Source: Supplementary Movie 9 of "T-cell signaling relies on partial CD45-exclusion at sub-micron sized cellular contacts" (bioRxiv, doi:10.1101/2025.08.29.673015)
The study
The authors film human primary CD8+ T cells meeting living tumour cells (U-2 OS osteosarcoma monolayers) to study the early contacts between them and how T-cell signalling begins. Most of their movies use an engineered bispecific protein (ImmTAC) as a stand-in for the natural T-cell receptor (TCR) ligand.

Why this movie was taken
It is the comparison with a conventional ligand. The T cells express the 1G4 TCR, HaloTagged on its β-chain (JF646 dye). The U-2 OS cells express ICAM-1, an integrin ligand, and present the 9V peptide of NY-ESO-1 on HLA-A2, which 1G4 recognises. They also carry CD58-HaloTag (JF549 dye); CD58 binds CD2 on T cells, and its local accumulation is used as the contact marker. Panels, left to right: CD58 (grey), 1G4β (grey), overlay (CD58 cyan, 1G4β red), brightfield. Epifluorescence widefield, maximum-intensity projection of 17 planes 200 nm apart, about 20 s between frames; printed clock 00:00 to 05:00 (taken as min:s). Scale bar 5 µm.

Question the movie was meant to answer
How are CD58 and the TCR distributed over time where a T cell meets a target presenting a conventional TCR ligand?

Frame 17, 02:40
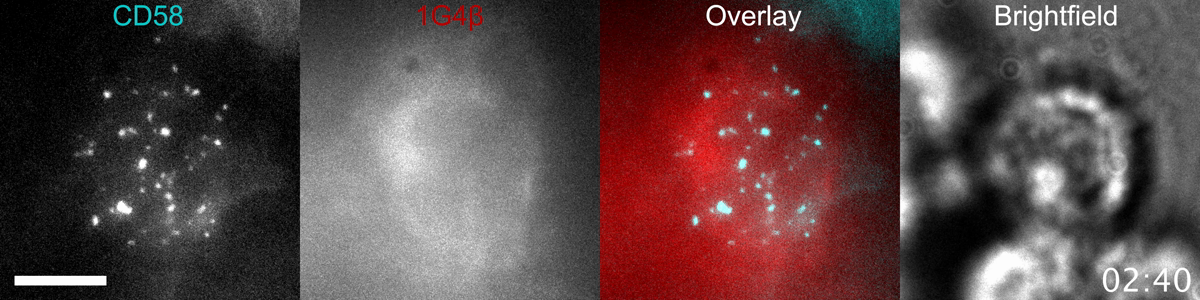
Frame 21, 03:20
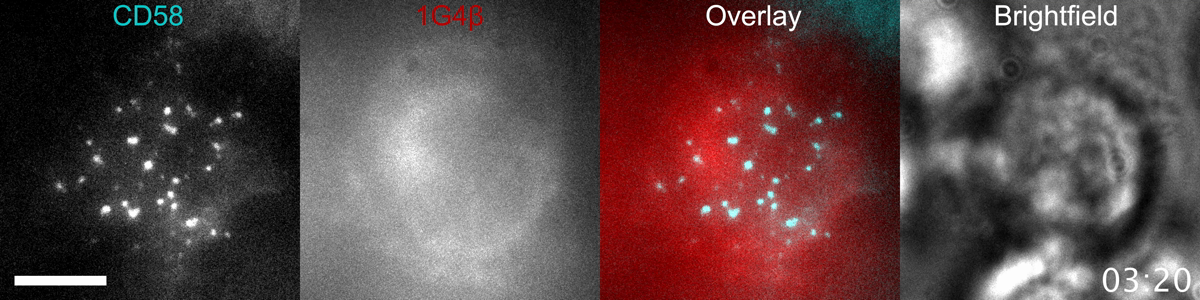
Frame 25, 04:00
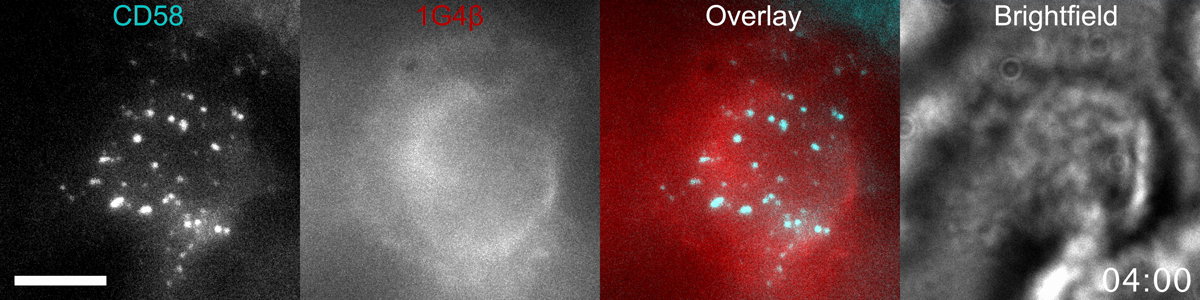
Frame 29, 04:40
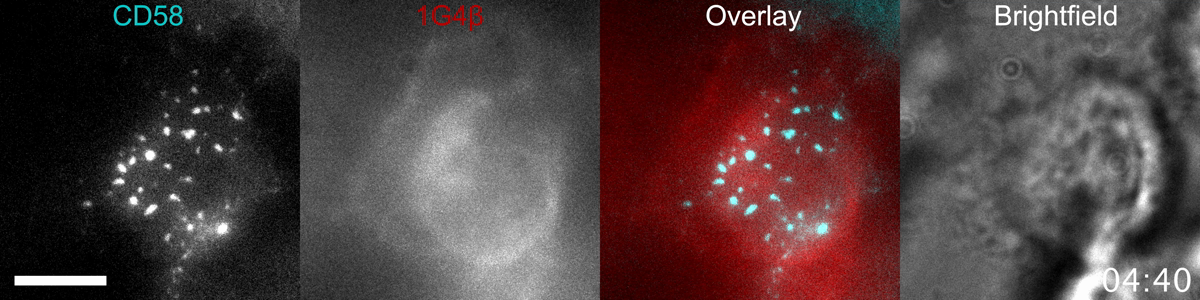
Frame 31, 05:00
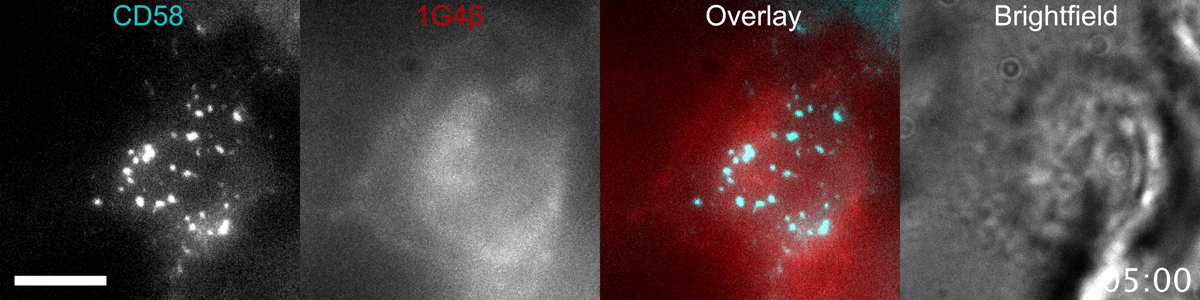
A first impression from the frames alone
CD2–CD58 contacts on one side are dragged inward together while the outer left tip stays anchored. Seen: left-side CD58 spots move about 1–1.5 µm inward over the 40 s from 04:00 to 04:40. The left 1G4β arc moves with them by roughly 0.8 µm, upper-right contacts barely move, and the outer left tip stays nearly fixed and thins to a strand. Neither whole-cell translation nor simple edge retraction fits this one-sided pattern. The implied 25–38 nm/s is plausible for actomyosin-driven lamellar flow. Inference: CD2 bonds couple to a contractile network that acts on one side only, so the cell may be polarising before any central synapse forms. The movement begins about 3–4 min after first contact, so it may be a switch from a spreading phase to a contractile one.

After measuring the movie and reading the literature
Contacts gather inward as the T cell shifts
In the one T cell filmed, the tiny adhesive contacts on its left side slide inward while those on the right barely move; this may be ordinary gathering of contacts added to a sideways shift of the cell, and it starts in the second minute, with a speed-up at about four minutes.

Limits first. This is one T cell. No actin, myosin or CD2 test exists, so cause is untested, and my independent check of cell translation supports my reading in only one of three time windows.

What is seen. In the last minute, CD58 contacts under the left side slide rightward toward the middle of the footprint. Two tumour-cell landmarks stay within about one pixel. At 240-280 s all 7 tracked left spots move right, by 0.87 µm on average; middle spots move 0.50 µm and right spots 0.11 µm. The left 1G4 arc moves 0.93 µm while the right arc is still. The faint outer outline collapses from round to triangular around a nearly fixed left apex, seen by eye only.

Timing. The motion does not start at 3-4 min: the two leftmost early tracks move inward from 80-100 s. It does speed up near 240 s, after a dip, with leftmost medians rising from about 16 to 24 nm/s. So the first reader's switch is wrong as an onset but may survive as an acceleration.

Is the pull one-sided? A rigid shift or rotation leaves 55% of the motion unexplained; uniform contraction plus a shift leaves 27%, and it predicts held-out spots better than left-only models in 3 of 3 windows, but by only 0.01-0.05 µm over the hinge. Seen from the 1G4 ring, motion is near symmetric at 240-280 s (left +0.43, right -0.33 µm) but not at 180-240 s (-0.13, -0.67) or 240-300 s (+0.22, -0.74). The contraction is also not uniform at 240-280 s. I favour gathering plus translation at about 55%, and a truly left-sided pull at about 30%.

Other movies. Gathering is significant in 9 of 11 windows of Movie 6 (ImmTAC with ICAM-1), with the two ends clearly moving oppositely in 2 of 11, and in 0 of 5 windows of Movie 2 (no TCR ligand), which has few linked spots. Movie 10 condenses by eye. One cell per condition shows no ligand dependence.

The paper. It reports that contacts frequently move centripetally into multifocal-synapse-like structures. Fig. S5n shows this very cell with its left contacts drawn in, uncommented. Spreading then contraction with centripetal transport is known on bilayers, only marginally MYH9-dependent in one study, and synapse symmetry breaking is known. What is left as new is the measured direction, speed and onset in one 9V cell. The observation is real and largely ordinary; the one-sided mechanism is neither shown nor excluded.

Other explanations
1. Contraction acting on the left only (first reader), about 30%. For: the hinge model is nearly as good (0.407 vs 0.387; 0.443 vs 0.430 µm), the right spots are almost still in the lab frame, the right 1G4 arc is still at 240-280 s while the left retracts, and ring-frame symmetry fails in 2 of 3 windows. Against: displacement declines gradually (0.87, 0.50, 0.11 µm), not in a step; the hinge sits at x=220-230, near the right side, so most of the field moves, not just the left half; it loses in 3 of 3 windows.
2. Rigid shift or rotation: leaves 55% of squared motion at 240-280 s. Under 3%.
3. Stage drift: landmarks within about 1 px at 240-300 s; right spots still. Under 1% for that period; not landmark-tested earlier.
4. Spot turnover: bright spots tracked for 100-260 s; faint peripheral spots do turn over. Under 3%.
5. Pushing by neighbouring T cells, about 8% as sole cause. For: neighbours touch the lower edge and move. Against: Movie 6 gathers with its T cell largely isolated. Could contribute to the shift.
6. Target-membrane flow: nearby CD58 landmarks still. Low.

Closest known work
Source preprint 10.1101/2025.08.29.673015 (opened): nearest; same system, reports centripetal motion of close contacts. Left as new: only the spot-by-spot direction, speed and onset in this one 9V cell.
PMC3421155 (opened): mouse T cells on bilayers spread to a maximum by 3 min then contract by 12 min; TCR microclusters move centripetally at 5.5 µm/min, only marginally dependent on MYH9. Same spread-then-gather order; here CD58 on a living tumour cell at about 1.4 µm/min. It weakens the assumption of a myosin II motor.
PMC12993941 (opened): immobile ICAM-1 disrupts centripetal actin flow in human CD8 cells and leaves microclusters relatively static (about 0.05 µm/s when mobile). Here contacts move at about half that speed on ICAM-1-bearing cells.
PMC7049817 (opened): synapse symmetry breaking with loss of WASP-dependent actin foci, 5-20 min; no CD58 tracking.
PMC5775504 (opened): human CD8 T cells alternate stable synapse and motile kinapse.
PMC5560663 (opened; only abstract and reference list returned): actomyosin arcs and TCR microcluster transport.
PMC2912367, PMC12936205 (search abstracts only): retrograde actin flow; inward and outward microclusters.

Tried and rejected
Rejected: stage drift at 240-300 s, duplicate frames, saturation; rigid translation and rotation; onset at 3-4 min. Not rejected: a speed-up at about 240 s. Ring-frame symmetry test: passed in 1 of 3 windows, failed in 2. Movie 5 gave no window with 9 linked contacts; Movie 2 was significant in 0 of 5 windows but with few spots, so absence there is tentative, although the same code found gathering in 9 of 11 Movie 6 windows. Mean 1G4 brightness falls from 133 to 97 grey levels over 220-300 s; probably clearing haze (inference), which may exaggerate the outer outline's thinning. Could not be run: actin, myosin, CD2-tail or no-peptide tests.

